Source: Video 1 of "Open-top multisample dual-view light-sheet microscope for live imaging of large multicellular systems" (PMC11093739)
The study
The authors build a light-sheet microscope with two opposing illumination objectives and two opposing detection objectives, and an open-top holder for several samples. They test it by live imaging of organoids, gastruloids and Hydra.

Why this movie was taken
It is a demonstration of long, multiposition imaging. Nine mouse intestinal organoids, imaged in parallel, are shown in a 3 x 3 layout; no differing treatments are indicated. All express the Fucci2 cell-cycle reporter: hCdt1-mCherry (generally marks G0/G1 nuclei) and hGem-mVenus (generally marks S/G2/M nuclei). The two channels are shown in magenta and cyan; the paper does not say which is which (probably magenta for mCherry, cyan for mVenus). Images are maximum intensity projections along z, taken every 10 min over about 3 days; the printed clock (hh:mm:ss) starts at 00:00:00 and reads 67:20:00 at the end. Scale bar 50 µm. At the end, selected organoids are enlarged in boxes as 3D animations; these are not further time points.

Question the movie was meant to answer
How do the size, shape and reporter pattern of each organoid behave over about 3 days, and how alike are the nine organoids?

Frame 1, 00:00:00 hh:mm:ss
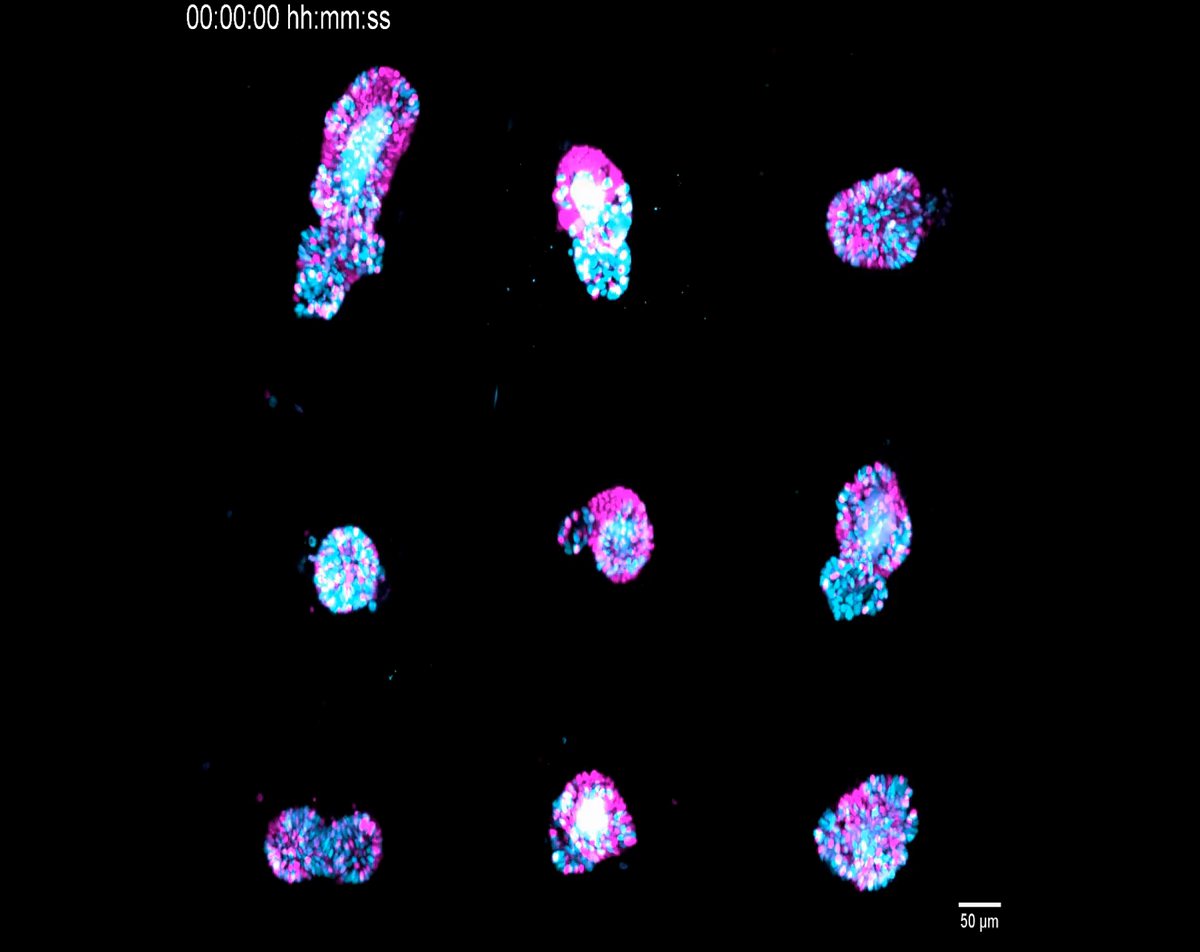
Each of these nine mouse intestinal organoids is a closed epithelium, normally one cell thick, with its apical side facing a lumen. In such cultures, stem cells sit among Paneth cells in crypt-like buds, where Wnt and Notch signals keep progenitors dividing. Their daughters move into villus-like regions, leave the cycle, differentiate and are finally shed into the lumen. Fucci2 reads this out through timed proteolysis: hCdt1-mCherry is destroyed as S phase begins and hGem-mVenus as cells exit mitosis. The paper's labelled optical sections of a similar organoid use the same channel assignment as I do here. Three days of parallel imaging will show how cycling relates to growth and budding, and how far organoids diverge without differing treatments.

They already start at different stages. The longest spans roughly 300 µm and has a lobed end, several have one side lobe, one is bilobed, and others are compact, some only about 100 µm long. In several two-part organoids, hGem nuclei dominate the smaller lobe while hCdt1 nuclei cap the larger body, suggesting a proliferative crypt bud beside a largely G0/G1 villus-like domain. Compact organoids intermix both states, so their cells are not all in one phase. Intense signal in both channels at some centres is probably shed, dying cells or autofluorescent luminal material; projection overlap could contribute, so it need not mark cycling cells.

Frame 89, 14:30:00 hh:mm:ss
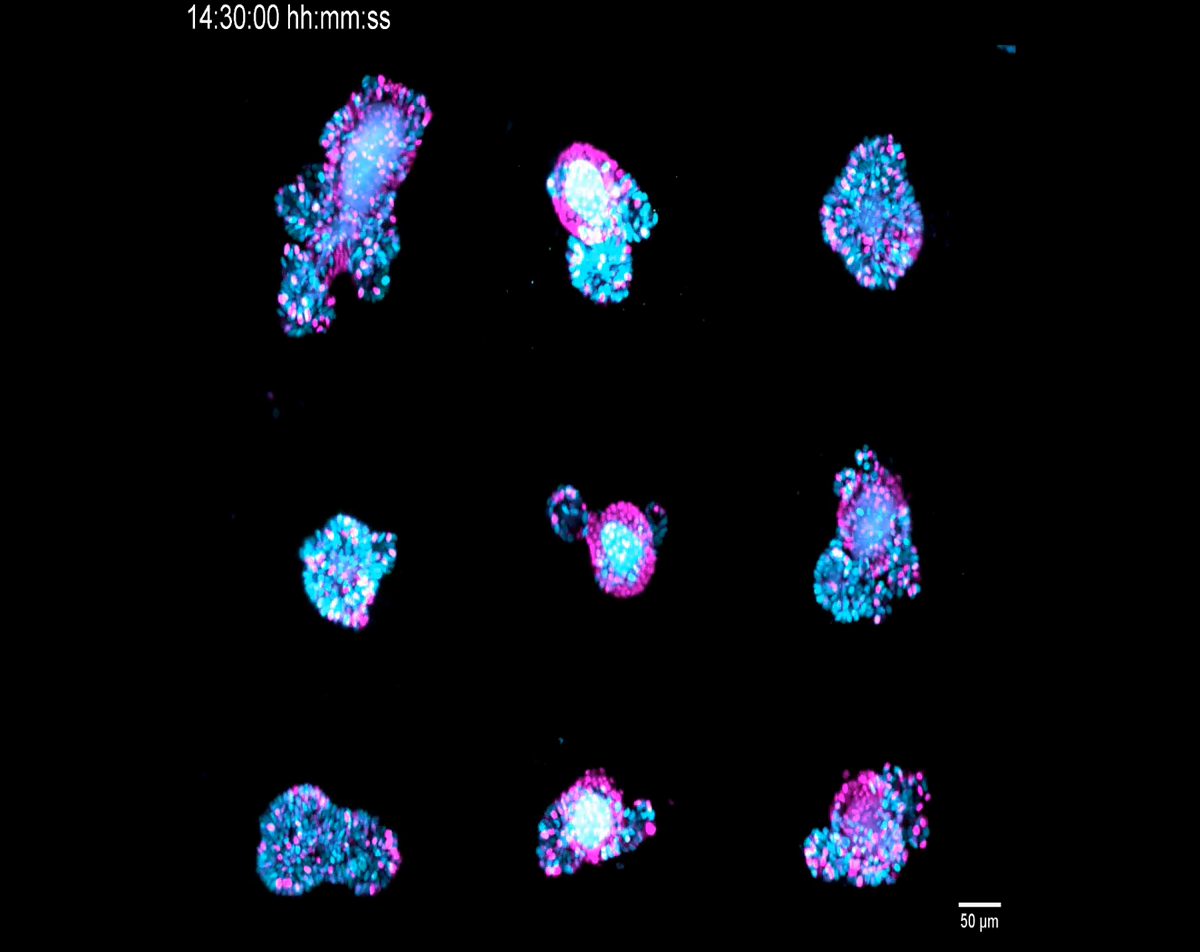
Most of these organoids are now building crypts: patches of cycling epithelium bulge outward while the central body stays about the same size. The longest organoid has split its lobed end into several distinct buds by about 7 h. Three others each add a bud to the one they had, clear by 7 to 12 h, and the smallest compact one turns angular only after about 10 h.

The buds are rich in hGem nuclei, whereas hCdt1 nuclei persist in the bodies and in the neck between the longest organoid's buds. One initially intermixed organoid now has an hCdt1-rich centre with mixed lobes, supporting crypt-villus partitioning. In other intestinal organoids, fate-dependent crypt and villus forces, apical constriction and lumen volume shape budding [PMC11999871]; probably the same here, though none is measured.

The bilobed organoid and two compact ones instead pass through a shared cell-cycle swing. After an hCdt1-leaning start, the hGem-rich share of each rises between about 6 and 12 h, from 38 to 76% of the bilobed outline and to about 66 and 73% in the others, while they enlarge with little budding. So many cells probably enter S phase together, perhaps after a common disturbance before imaging. Bleaching of mCherry cannot explain it, since hGem rises and the remaining hCdt1 nuclei stay bright. Division synchrony varies widely among organoids elsewhere too [PMC9388485].

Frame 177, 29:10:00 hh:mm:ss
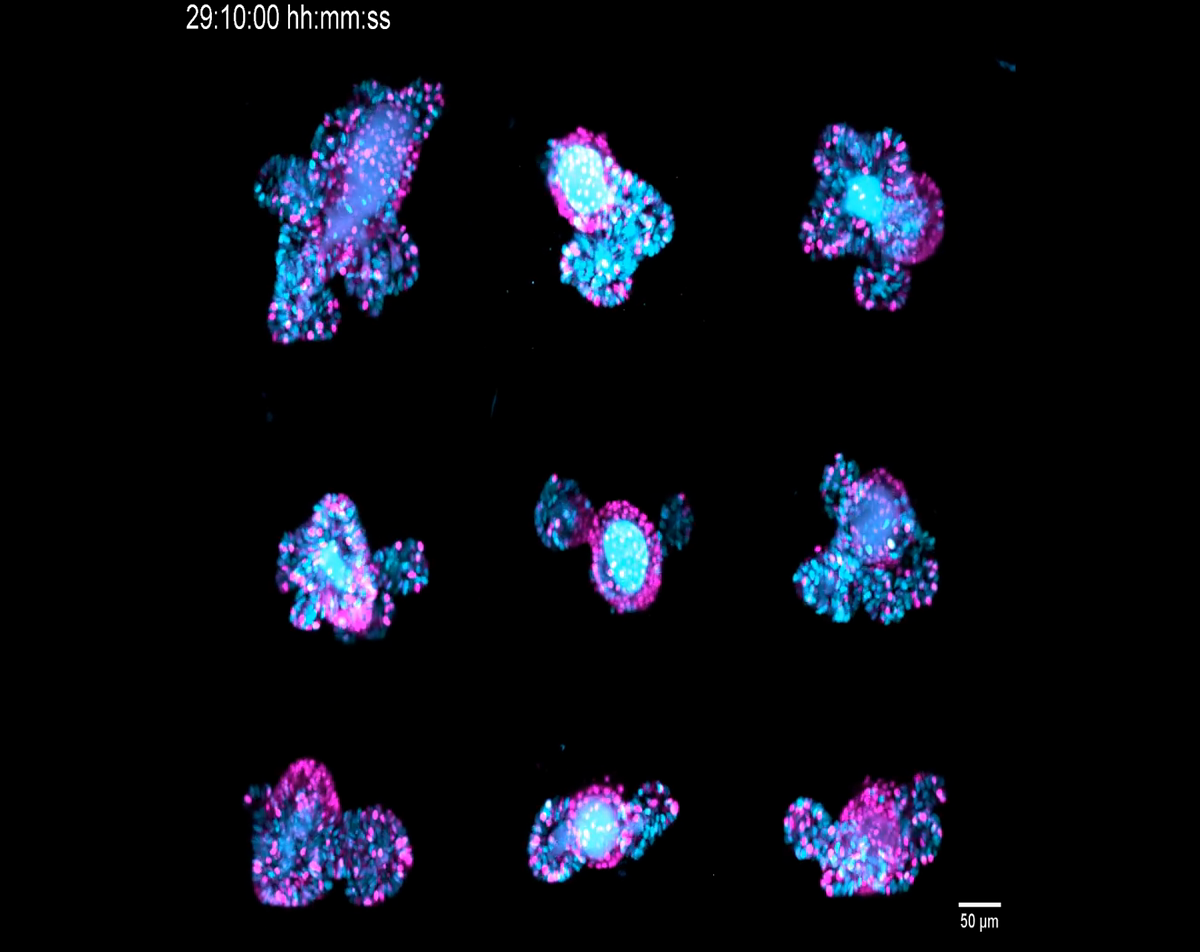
The organoids that lagged are now breaking symmetry: a group of neighbouring cells leaves the cycle while the remaining epithelium buds. The compact organoid that had only enlarged gains an hCdt1-rich flank from about 17 to 19 h, then folds into several hGem-rich buds by 24 h. The bilobed organoid raises an hCdt1-rich dome between about 20 and 24 h, with a small bud beside it by 29 h, and the smallest organoid forms a similar patch as its buds separate. In all three the hGem-rich share falls back, most in the bilobed organoid, from 76% at 12 h to about 38% at 29 h. Their shared hGem-rich phase therefore passed before a lasting G0/G1 domain formed.

Such coherent patches probably are new villus-like domains, where hCdt1 builds up in cells that no longer enter S phase; no differentiation marker confirms it. The bright core appearing in the formerly compact organoid probably reflects shed or autofluorescent luminal material.

Organoids already partitioned mainly extend their crypts. In the central one, the buds move outward on hCdt1-rich necks while its body barely changes. Scattered hCdt1 nuclei within buds could be cycling cells in G1 or non-dividing Paneth cells. The bilobed organoid also flattens along its lower edge, probably against a surface or the limit of the imaged volume, so not all of its shape need be self-made.

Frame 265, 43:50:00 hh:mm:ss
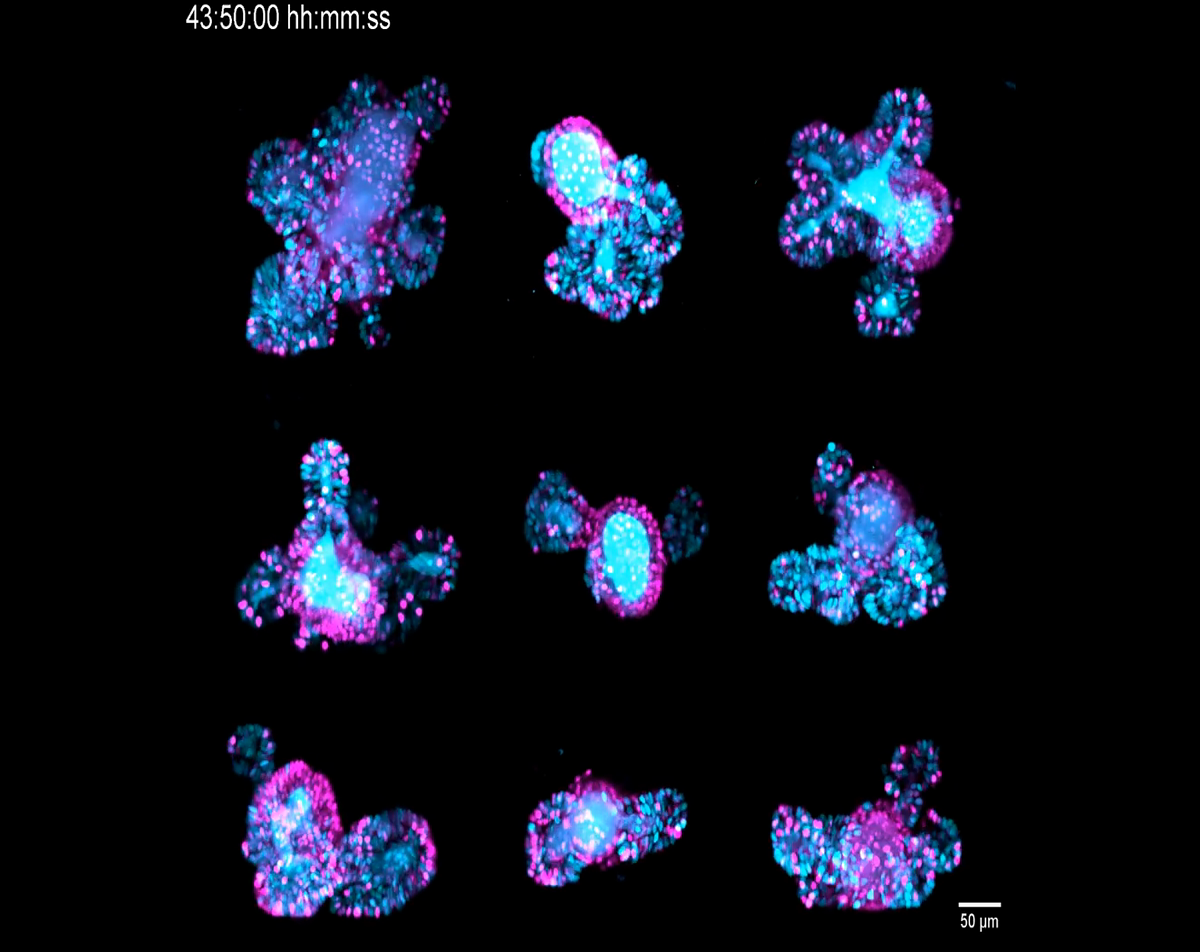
Crypts are now lengthening and adding buds while the hCdt1-rich bodies grow less, so growth remains concentrated in the hGem-rich epithelium. The organoid that began smallest draws one broad bud into a finger, its tip advancing about 60 µm in this interval, with hCdt1 nuclei collecting toward its base. In the bilobed organoid, the small bud beside the dome moves outward until by about 39 to 44 h it only just meets the body. The longest adds another bud near its lobed end. Probably crypt divisions supply cells that leave the cycle as they reach the neck, though individual cells cannot be followed here.

In the star-shaped organoid, strong signal fills the hCdt1-rich domain after about 32 h and then reaches into the buds as tapering arms. This continuous, branching pattern supports luminal material over overlapping nuclei and suggests that the crypt lumens open into the central cavity. Shed cells or debris could be accumulating there.

The growth is uneven. The star-shaped and finger-bearing organoids enlarge their outlines by about half, whereas the central organoid and its neighbour on the bilobed organoid's row add only about 15%. The central organoid is not idle, however: from about 34 h its larger bud gains a luminal glow of its own, still separated from the body's by an hCdt1-rich neck.

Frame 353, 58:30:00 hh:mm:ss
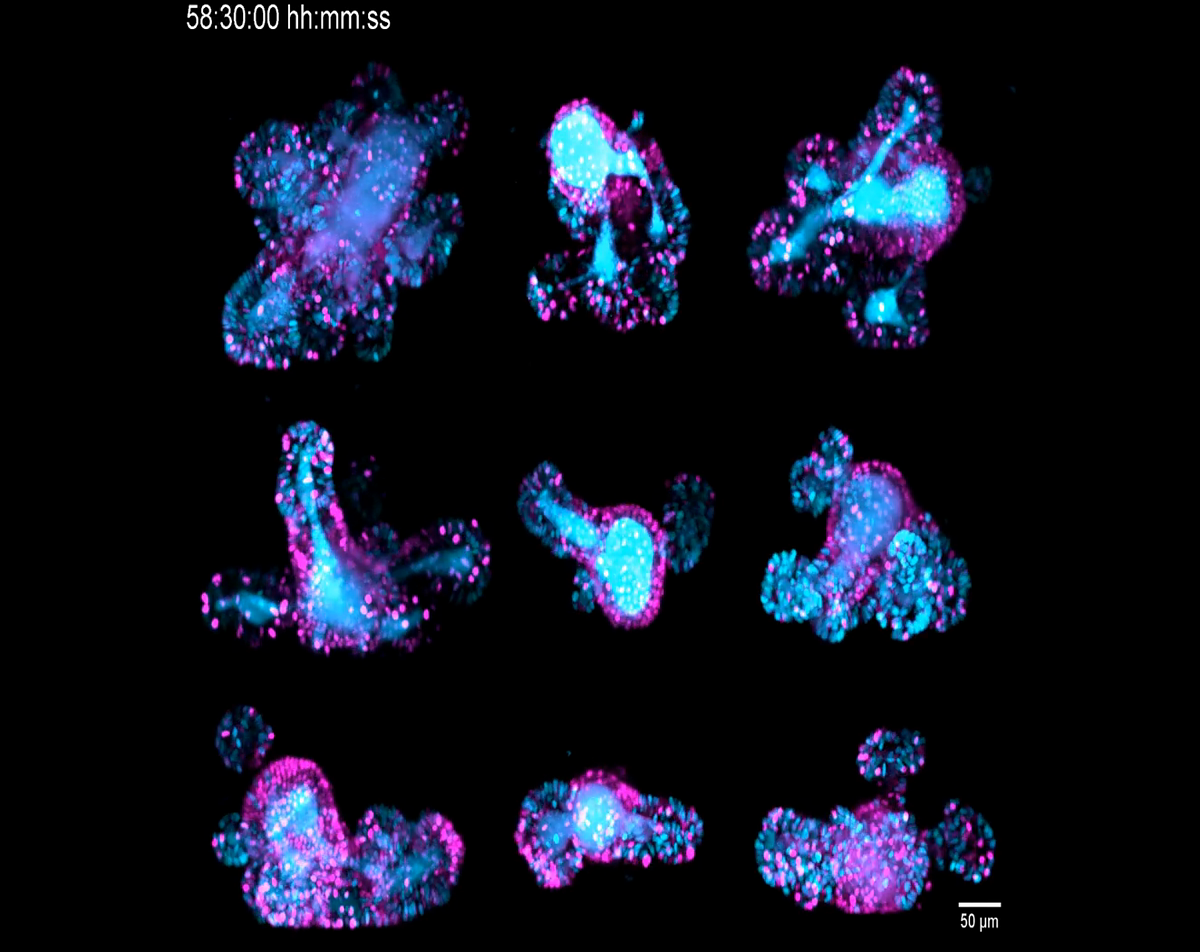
The crypts are now drawing out into open tubes joined to the main cavity. In the finger-bearing organoid, two side buds extend about 35 to 40 µm while hCdt1 nuclei line the shafts and hGem nuclei persist towards the finger's tip. The saturated core fades after about 49 h as the arms fill, probably because luminal material spreads into them. The central organoid speeds up: its glowing round bud narrows into a tube whose luminal signal joins the body by about 56 h, and a small bud appears on its flank from about 48 h. The star-shaped organoid's lower bud gains a thin luminal thread to the body by about 58 h. Three other organoids now show such branches, strengthening the case for connected lumens.

The organoid with the brightest oval body changes its cycle balance instead. From about 49 h hGem nuclei thin out in its lower crypts, where hGem signal falls by nearly half between 48 and 56 h while hCdt1 signal rises by about a third. An hCdt1-rich patch forms between these crypts and the body. Probably more cells there are pausing in G0/G1 and extending the villus-like domain, although cell loss could contribute, since the nuclei also become sparser. Its neighbours show no comparable loss, so this is not a shared arrest. The longest organoid mainly enlarges existing buds.

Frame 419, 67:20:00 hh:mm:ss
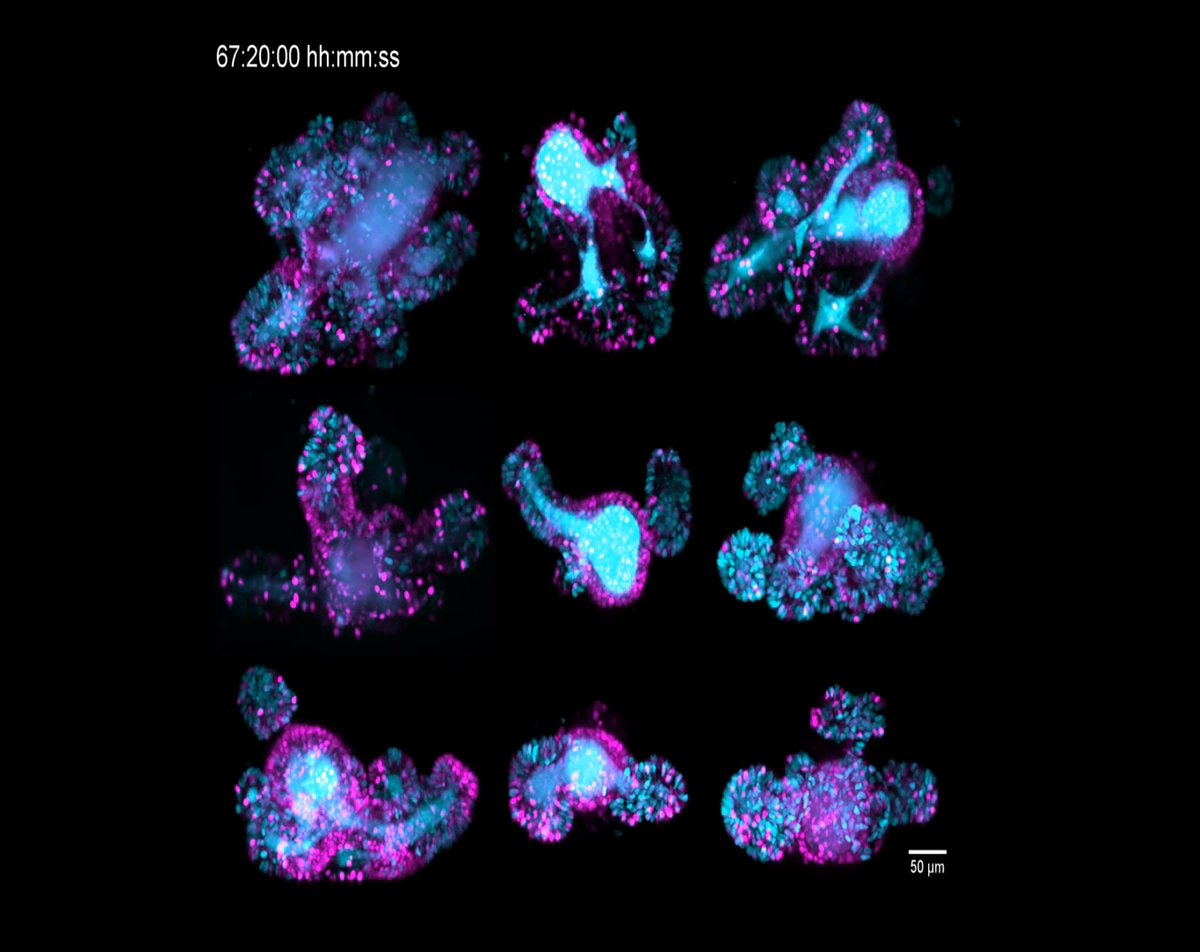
The organoids are refining their crypt-villus layout rather than adding many crypts. Of the bottom-row organoids, the middle one rounds one arm into a hGem-rich bud on a narrower neck, while the central organoid's detached-looking bud lengthens by roughly 25 µm. In the bilobed organoid, luminal signal reaches along the lower arm by about 66 h as hCdt1 nuclei line its edge, suggesting that another crypt lumen has joined the main cavity. The star-shaped organoid's lower lumen gains several points, perhaps an early sign of branching.

The finger-bearing organoid instead loses more than half of its core luminal signal between about 62 and 67 h. The body and its arms dim together, which fits connected lumens, while hGem nuclei at the finger's tip and hCdt1 nuclei in its walls stay bright. The other eight organoids do not dim, so it is probably releasing or diluting its contents; a leak itself is not seen. A few hCdt1 cells now lie outside the brightest oval body, as they already had outside the organoid beside the bilobed one, possibly cells leaving on the basal side.

Over three days, all nine organoids reach a budded form with hGem-rich crypts, and most gain a clear hCdt1-rich body. Their outlines enlarge 2.3- to 4.7-fold, most in the three that passed through the early hGem-rich phase, and they differ in timing, crypt number and luminal filling.

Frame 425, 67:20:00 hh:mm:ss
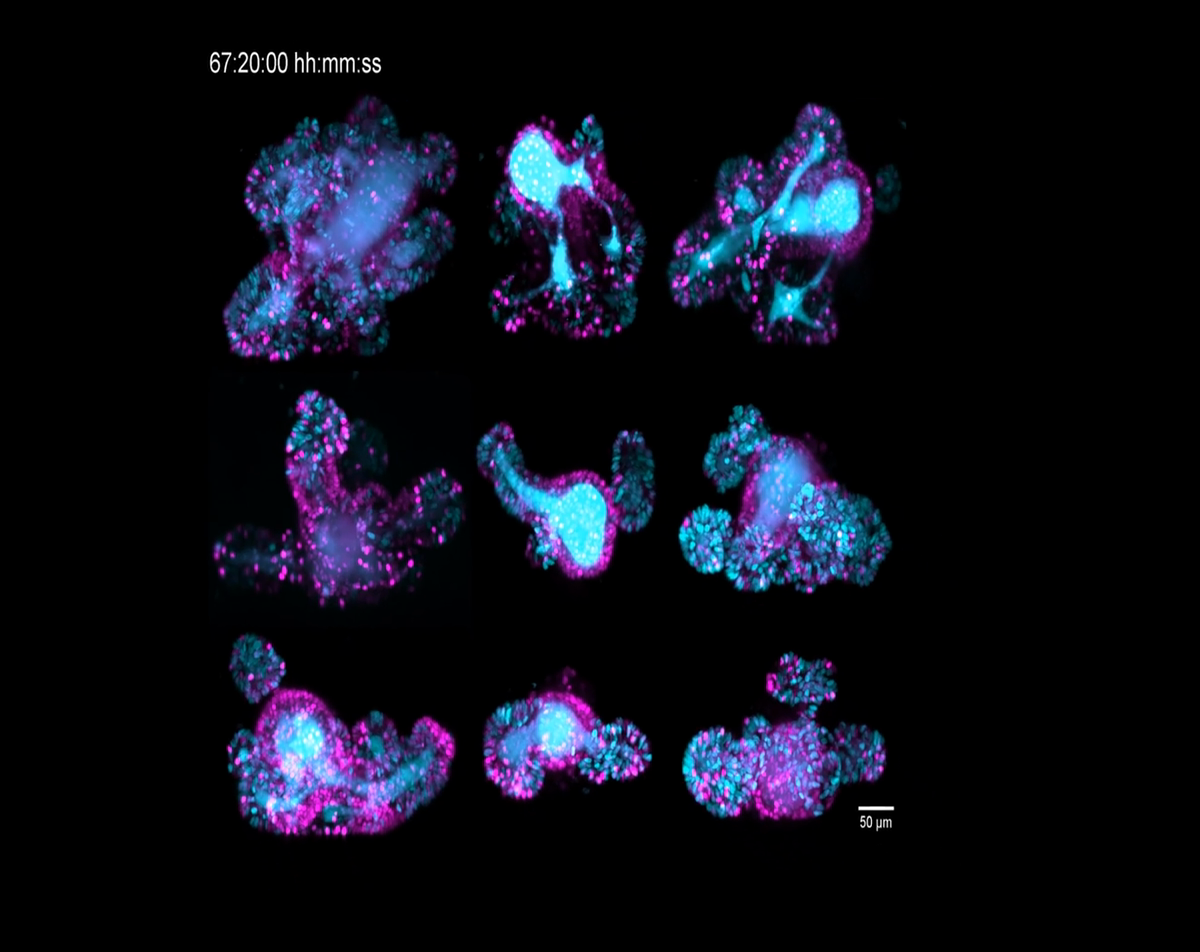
The organoids have not changed: the clock stays at 67:20:00, and the apparent shrinkage is a display zoom, since the scale bar shrinks with the tissue. No growth, contraction or cell-cycle shift should be read from it.

The held endpoint does show how the final layout fits together. In the central organoid, a thin rim of hCdt1 nuclei surrounds the luminal signal, as expected for a single-layered villus-like epithelium largely in G0/G1. Its long crypt opens into that cavity, whereas the bud on the opposite side shows no filled lumen joining it. That bud may have a closed or very narrow neck, or a connection hidden by the projection. In the organoid beside the scale bar, a thin strand of nuclei still joins the upper bud to the body, so this bud probably remains attached by a narrow stalk.

